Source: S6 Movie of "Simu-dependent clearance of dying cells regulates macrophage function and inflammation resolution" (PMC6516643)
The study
The authors use live Drosophila embryos to ask how dying cells affect the behaviour of macrophages, including their migration and their responses to laser wounds.

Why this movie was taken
To calibrate a way of inducing extra cell death. Embryos carry the proapoptotic gene hid under a heat-shock promoter (hs-hid) and ubiquitously express the caspase reporter apoliner (da-GAL4). Apoliner joins membrane-tethered CD8-RFP to nls-GFP; caspase cleavage frees the GFP to enter nuclei, while the RFP stays on membranes. Five panels show embryos heat-shocked for 0 (negative control), 5 and 15 min (top, left to right), and 30 and 60 min (bottom). The time course plays twice: first the GFP channel alone in grey, then merged, GFP green and RFP purple. The printed clock, from 60 to 260 min, gives time after heat shock; frames appear to be about 10 min apart (inferred from frame count). Probably ventral views, as in the related figure. Scale bar 50 µm.

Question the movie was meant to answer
How does the reporter signal in the embryo change over time after heat shocks of different lengths, and in which cells?

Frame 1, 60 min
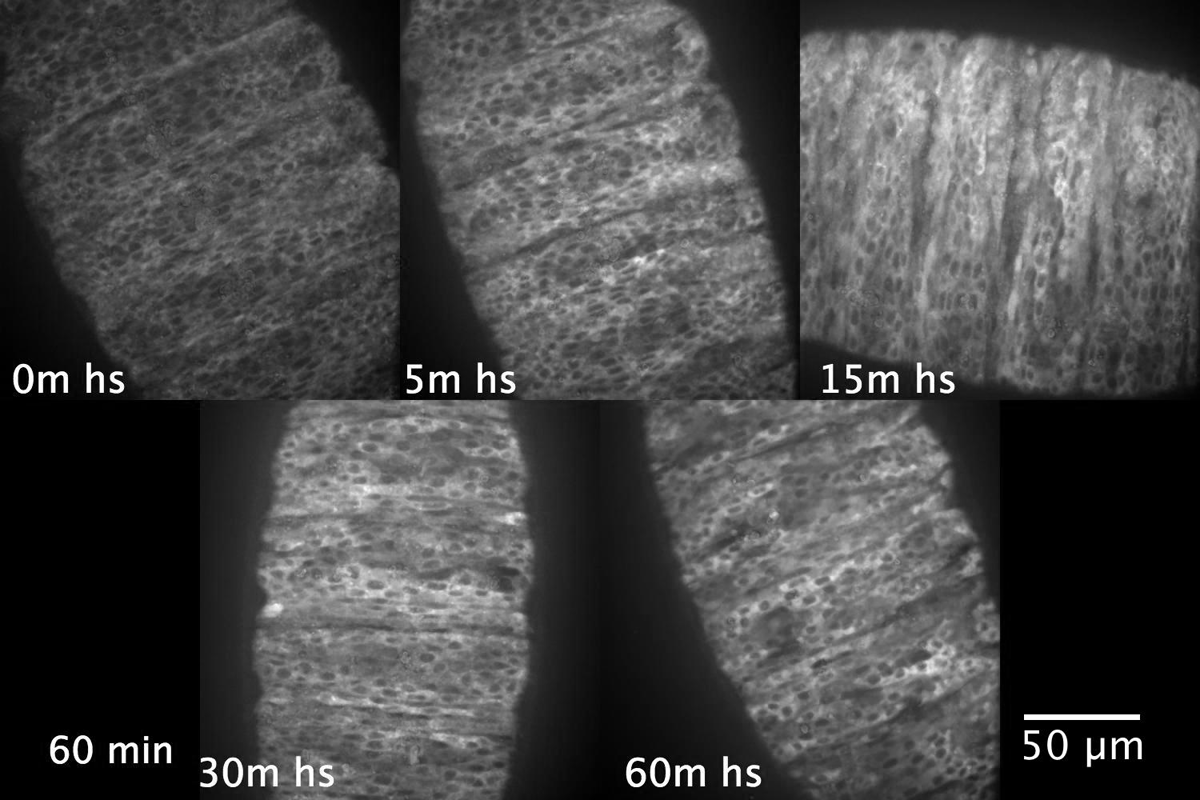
The embryo's surface epithelium is being used here to read out how a pulse of Hid pushes cells toward apoptosis. In fly cells generally, DIAP1 restrains caspases; Hid antagonises DIAP1, freeing the initiator caspase Dronc to activate effectors such as Drice and Dcp-1. Heat shock switches on hs-hid, and longer shocks should load cells with more Hid, though cells must still transcribe and translate it, then cross their own caspase threshold. Apoliner reports that crossing: intact sensor holds GFP at membranes, while cleavage releases it into the nucleus.

One hour after heat shock, most epidermal cells in all five embryos still appear to hold the sensor uncleaved, because GFP outlines them and fills their periphery while their nuclei remain dark. The folds crossing each embryo are probably segmental grooves, and the tissue is continuous between them. The heat-shocked embryos are brighter than the control, and the 60 min embryo has patches of especially bright cells, but these cells mostly keep dark nuclei. That brightness therefore probably reflects sensor level, cell shape or focal depth more than caspase activity. A few compact bright spots could be early dying cells or debris. The informative change will be GFP moving into nuclei, and whether longer shocks bring it sooner or in more cells.

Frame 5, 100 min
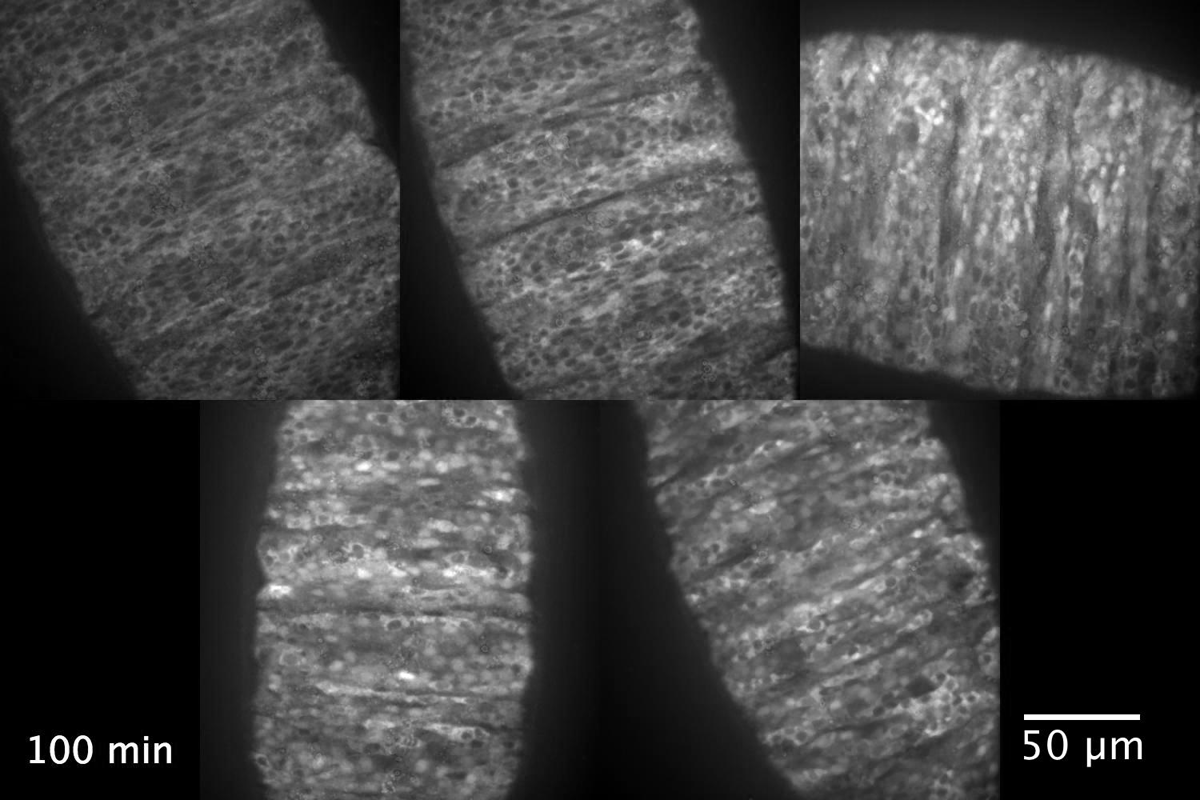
Effector caspases are now cutting the sensor in many epidermal cells of the 15 and 30 min embryos. A few of their nuclei, dark at 60 min, hold freed GFP by about 70 min in both embryos; more fill by 80 to 90 min, and many are bright by 100 min. The control's nuclei stay dark, and the 5 min embryo's mostly do too, with a few possible exceptions in its brightest patch, so a short pulse probably leaves most cells below threshold for now. The delay fits the time needed to make Hid, overcome DIAP1 and import GFP.

Cells respond unevenly: in the 15 min embryo a cluster between two grooves converts first, while neighbours still hold dark nuclei, perhaps because Hid or DIAP1 levels differ. The epithelium remains largely continuous, so cleavage precedes any general collapse.

Dose and response do not simply rise together. The 60 min embryo has some filled nuclei, yet many cells keep dark ones. Prolonged heat may slow protein synthesis or nuclear import, or induce protective chaperones; this is a guess from one embryo.

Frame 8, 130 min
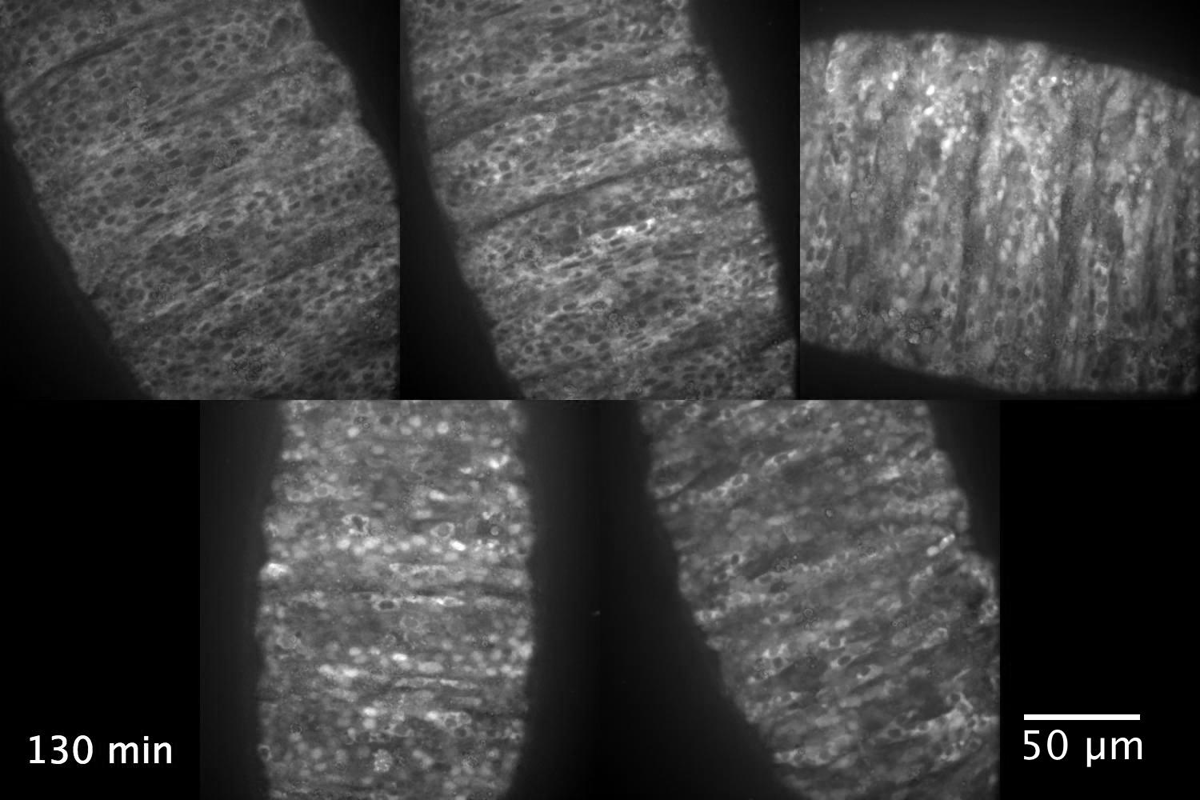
The 30 min embryo has moved from scattered sensor cleavage to a response shared by much of its epidermis. Its nuclei now stand out as separate, rounded, GFP-filled bodies against dimmer cell borders, as expected if caspases keep emptying the membrane pool into nuclei. Some grooves also become less distinct, so the cells may be rounding or loosening from one another, although a focal shift could contribute.

The 15 min embryo remains mixed: filled nuclei persist beside cells with dark ones, so cells with the same heat history still differ in whether they cross threshold. Near its lateral edge, a cluster of small round bodies becomes conspicuous by 130 min; these are probably apoptotic fragments, perhaps inside macrophages, which are not labelled here.

The 60 min embryo dims somewhat and shows faint filled nuclei among bright-rimmed, dark-nucleus cells, so its response still looks weaker than the 30 min embryo's. In the 5 min embryo one patch brightens but most nuclei stay dark, and the control is unchanged.

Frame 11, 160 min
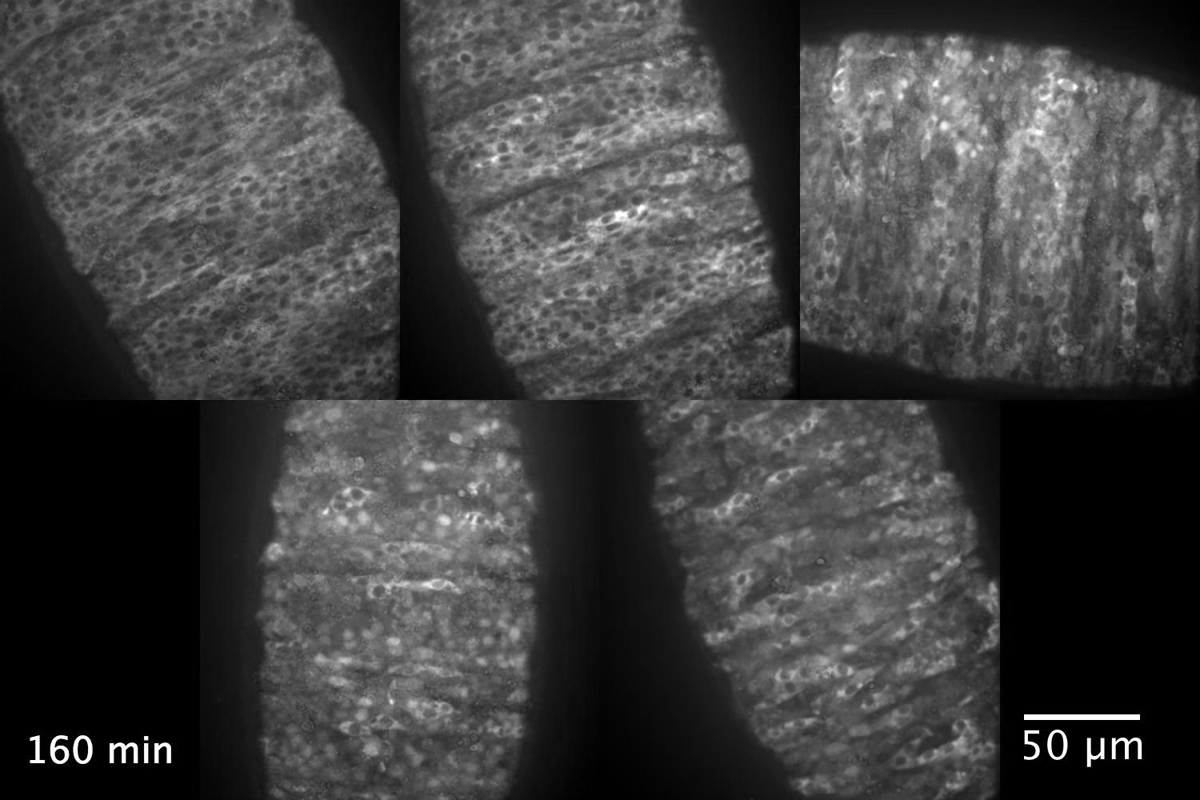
Caspase-positive cells in the 15 and 30 min embryos now seem to be leaving the early, nuclear phase of the response. Many GFP-filled nuclei lose contrast and merge into a diffuse haze, gradually from 130 to 160 min. Bleaching alone is unlikely, as the control's epidermis slowly brightens over the same frames, though focal change may contribute. Caspases are known to cleave lamins, so leaky nuclei could be releasing GFP; breakdown or removal of dying cells could also do this.

Against that haze, short rows of bright-rimmed, dark-nucleus cells stand out in the 15, 30 and especially 60 min embryos. They have probably stayed below threshold. Local survival signalling is one possibility: EGFR/ERK signalling keeps endogenous hid off in the fly embryo's epidermis (PMC6231689), and Ras signalling also inactivates Hid protein by phosphorylation (PMC2773777). Only the second route should restrain Hid made from a heat-shock promoter.

The 60 min embryo's nuclear signal is faint as well as sparse, which could mean either a weaker response or one that moves quickly into haze. The 5 min embryo's bright cells still keep dark nuclei, and the control remains uncleaved.

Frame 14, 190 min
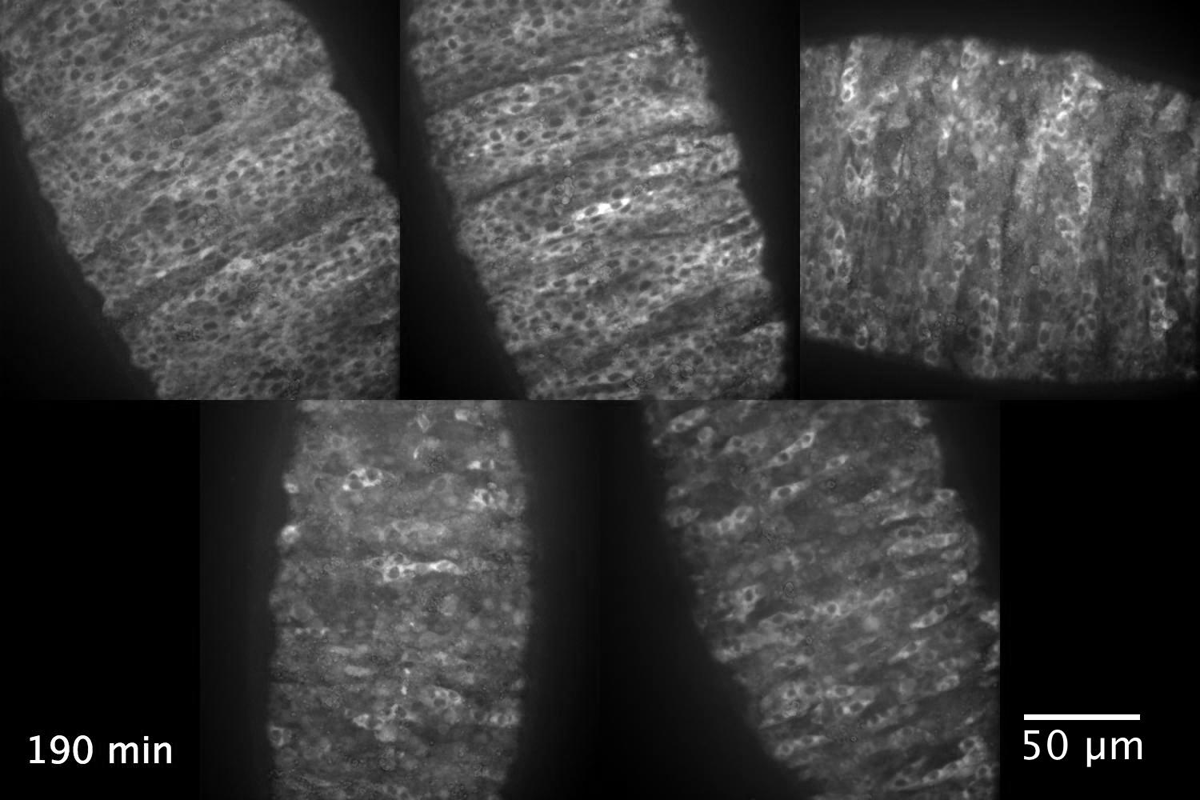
The heat-shocked epidermis is settling into two populations: cells that have cut their sensor and are losing nuclear GFP, and cells that still withhold it from the nucleus. In the 30 min embryo, the filled nuclei that remained at 160 min fade step by step into the haze, extending the late phase inferred earlier, whether through nuclear leakage, breakdown or clearance.

The bright-rimmed, dark-nucleus cells mostly persist in the same short rows in the 15, 30 and 60 min embryos, standing out more as their surroundings dim. They show no clear wave of conversion over these 30 min, so many are probably resistant rather than merely slow. The heat-shock pulse may also be waning as Hid turns over. The rows run parallel to the segmental grooves. ERK activity peaks near segment boundaries in normal embryos (PMC6231689), so protection could depend on position. However, the rows have no clear fixed place within each segment, and epidermal cells here are elongated in that direction anyway, so alignment alone does not show it.

The control and most of the 5 min embryo keep continuous sheets with dark nuclei. The 5 min embryo's brightest patch intensifies, but this alone does not establish cleavage.

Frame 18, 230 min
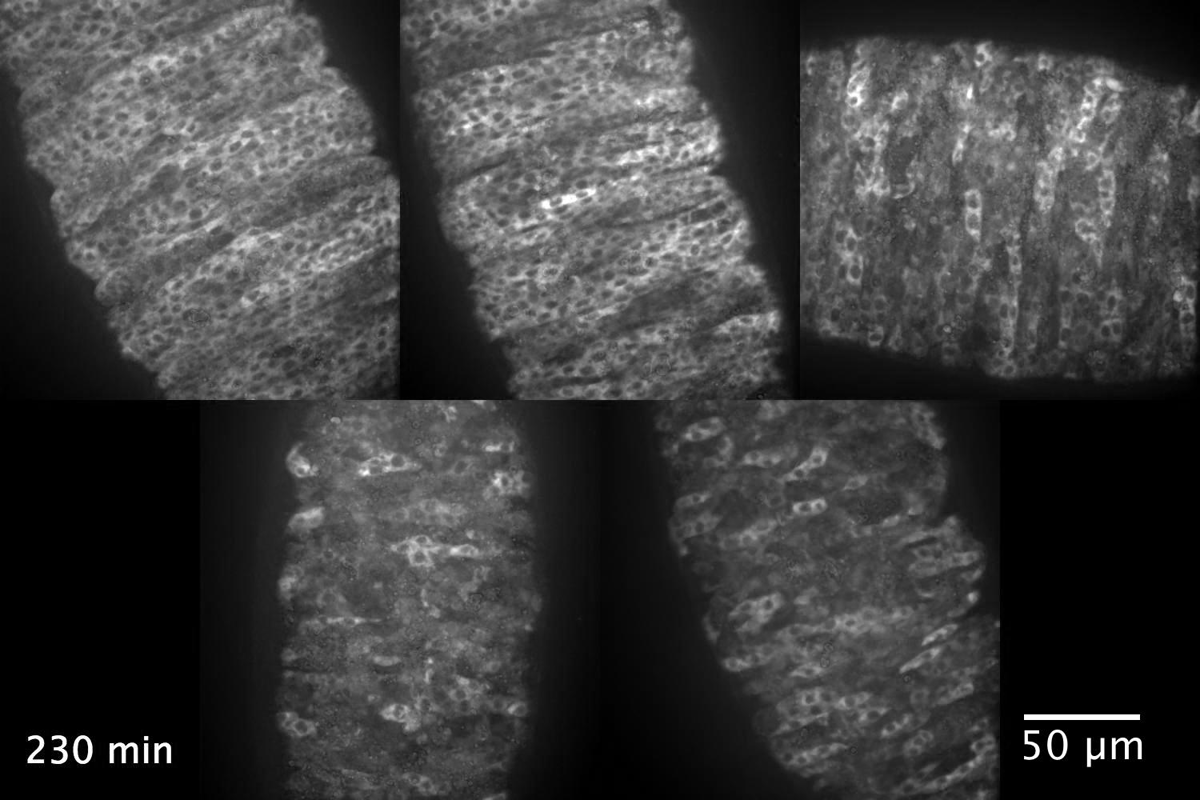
The surviving-looking epidermal cells are holding their state: in the 15, 30 and 60 min embryos, recognisable clusters still exclude GFP from their nuclei 40 min later. No new wave of nuclear GFP appears, which favours a largely completed response over slow conversion. Much of the tissue between them remains a dim haze. In the 15 min embryo, however, additional dimly outlined cells with dark nuclei begin to emerge from that haze, most clearly near one lateral edge. They may be survivors refilling with intact sensor, spreading, or being uncovered as remnants shift; a focal change could also contribute.

The control and 5 min epidermis continue normal-looking morphogenesis. Their segmental grooves deepen and their edges become more scalloped, while nearly all nuclei stay dark. In the 5 min embryo the central bright patch is joined by bright cells toward one lateral edge; their nuclei are mostly dark, so this is not spreading caspase activity.

A thin, curved body beside one row in the 15 min embryo keeps its place next to that row throughout these 40 min. A stretched epidermal cell therefore fits at least as well as a roaming macrophage, though neither is specifically marked.

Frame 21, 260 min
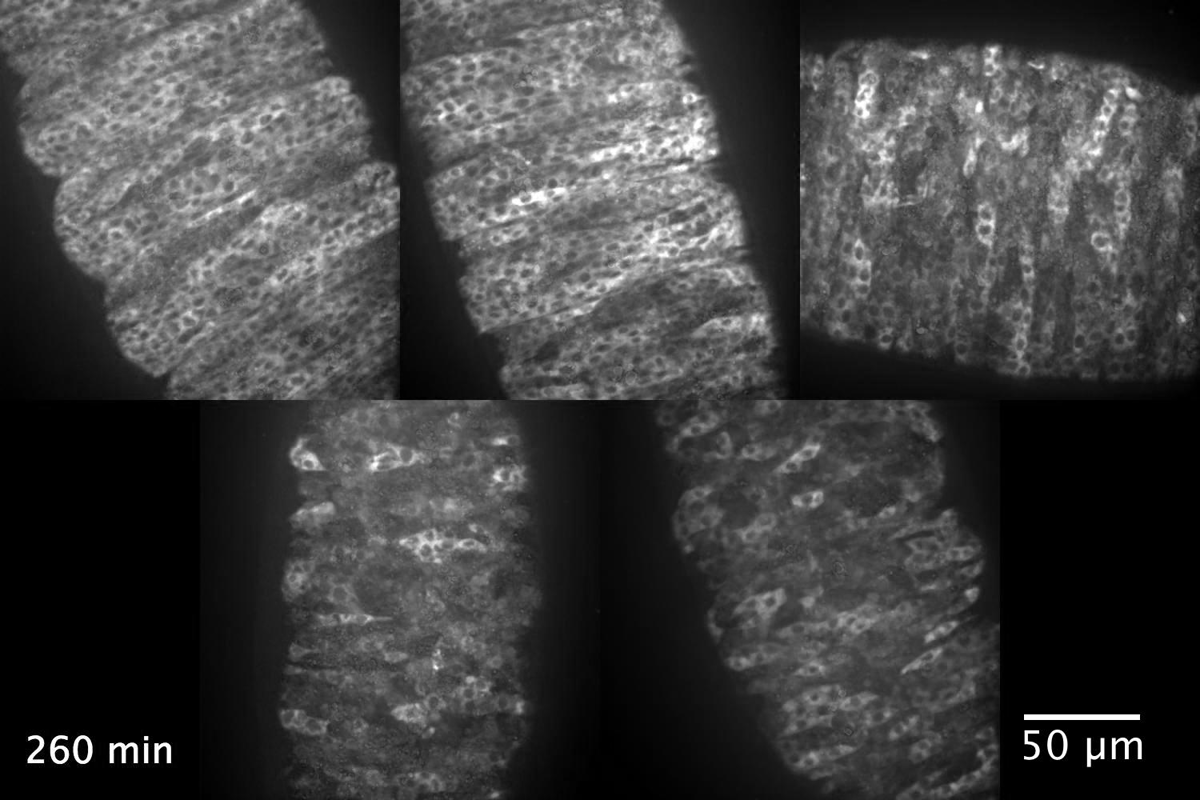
The response is split by dose between 5 and 15 min of heat shock at the clock's last time point, but the 15 min epidermis is still changing. In the 15, 30 and 60 min embryos the same clusters still exclude GFP from their nuclei, and no new nuclear wave appears among them. Those cells have probably escaped the Hid pulse, though an uncleaved sensor does not prove long-term survival. Dimly outlined cells with dark nuclei keep becoming more numerous in the 15 min embryo, and near one lateral edge they now form almost continuous patches. Survivors are probably restoring or spreading into the sheet there. Cells that recovered after brief caspase activity are another possibility, since such survival is known in other fly tissues (PMC4865370), but no single cell is seen to do this here.

Several clusters in the 30 min embryo keep tapered ends reaching into the dim surroundings, perhaps because the cells stretch or crawl where neighbours were lost, but they close no visible gap.

In the control, segments bulge further between deepening grooves, so morphogenesis continues in tissue that is not cutting its sensor. The 5 min embryo does likewise, and a broad band of its cells brightens toward one lateral edge. Their nuclei mostly remain dark, which suggests more sensor or tighter cell packing rather than spreading caspase activity.

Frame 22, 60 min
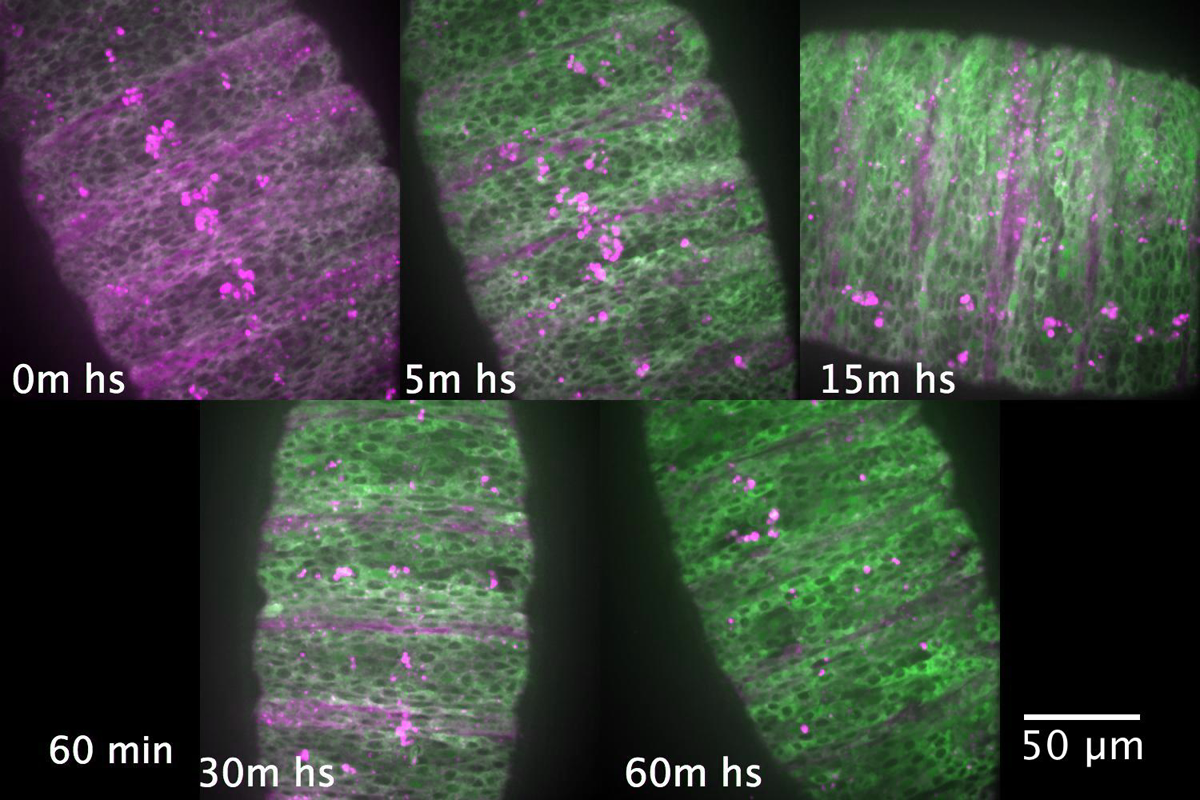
The time course has restarted with membrane-tethered RFP added, so the epidermis is back at its starting state rather than recovering. Most cells still outline themselves with both halves of the sensor around dark nuclei.

RFP also reveals clusters of round bodies with little GFP, including in the unshocked control, so some predate or are independent of Hid. They are probably apoptotic corpses inside macrophages, since GFP is quenched as phagosomes acidify (PMC7612538) while many red proteins persist. In the control and 5 min embryos they form a loose row along the body axis, perhaps macrophages at the ventral midline clearing developmental deaths, though macrophages are unmarked. In the 15 min embryo the row instead lies near one edge, so this embryo is probably rolled, with its midline close to that edge and more of its flank in view. Smaller RFP-rich spots and bands follow the segmental grooves.

The heat-shocked epidermis, most clearly at 60 min, has more GFP relative to RFP than the control. With nuclei mostly dark, this need not mean cleavage: heat may boost GAL4-driven sensor, whose GFP probably matures before its RFP, or the embryos may differ in age or display scaling.

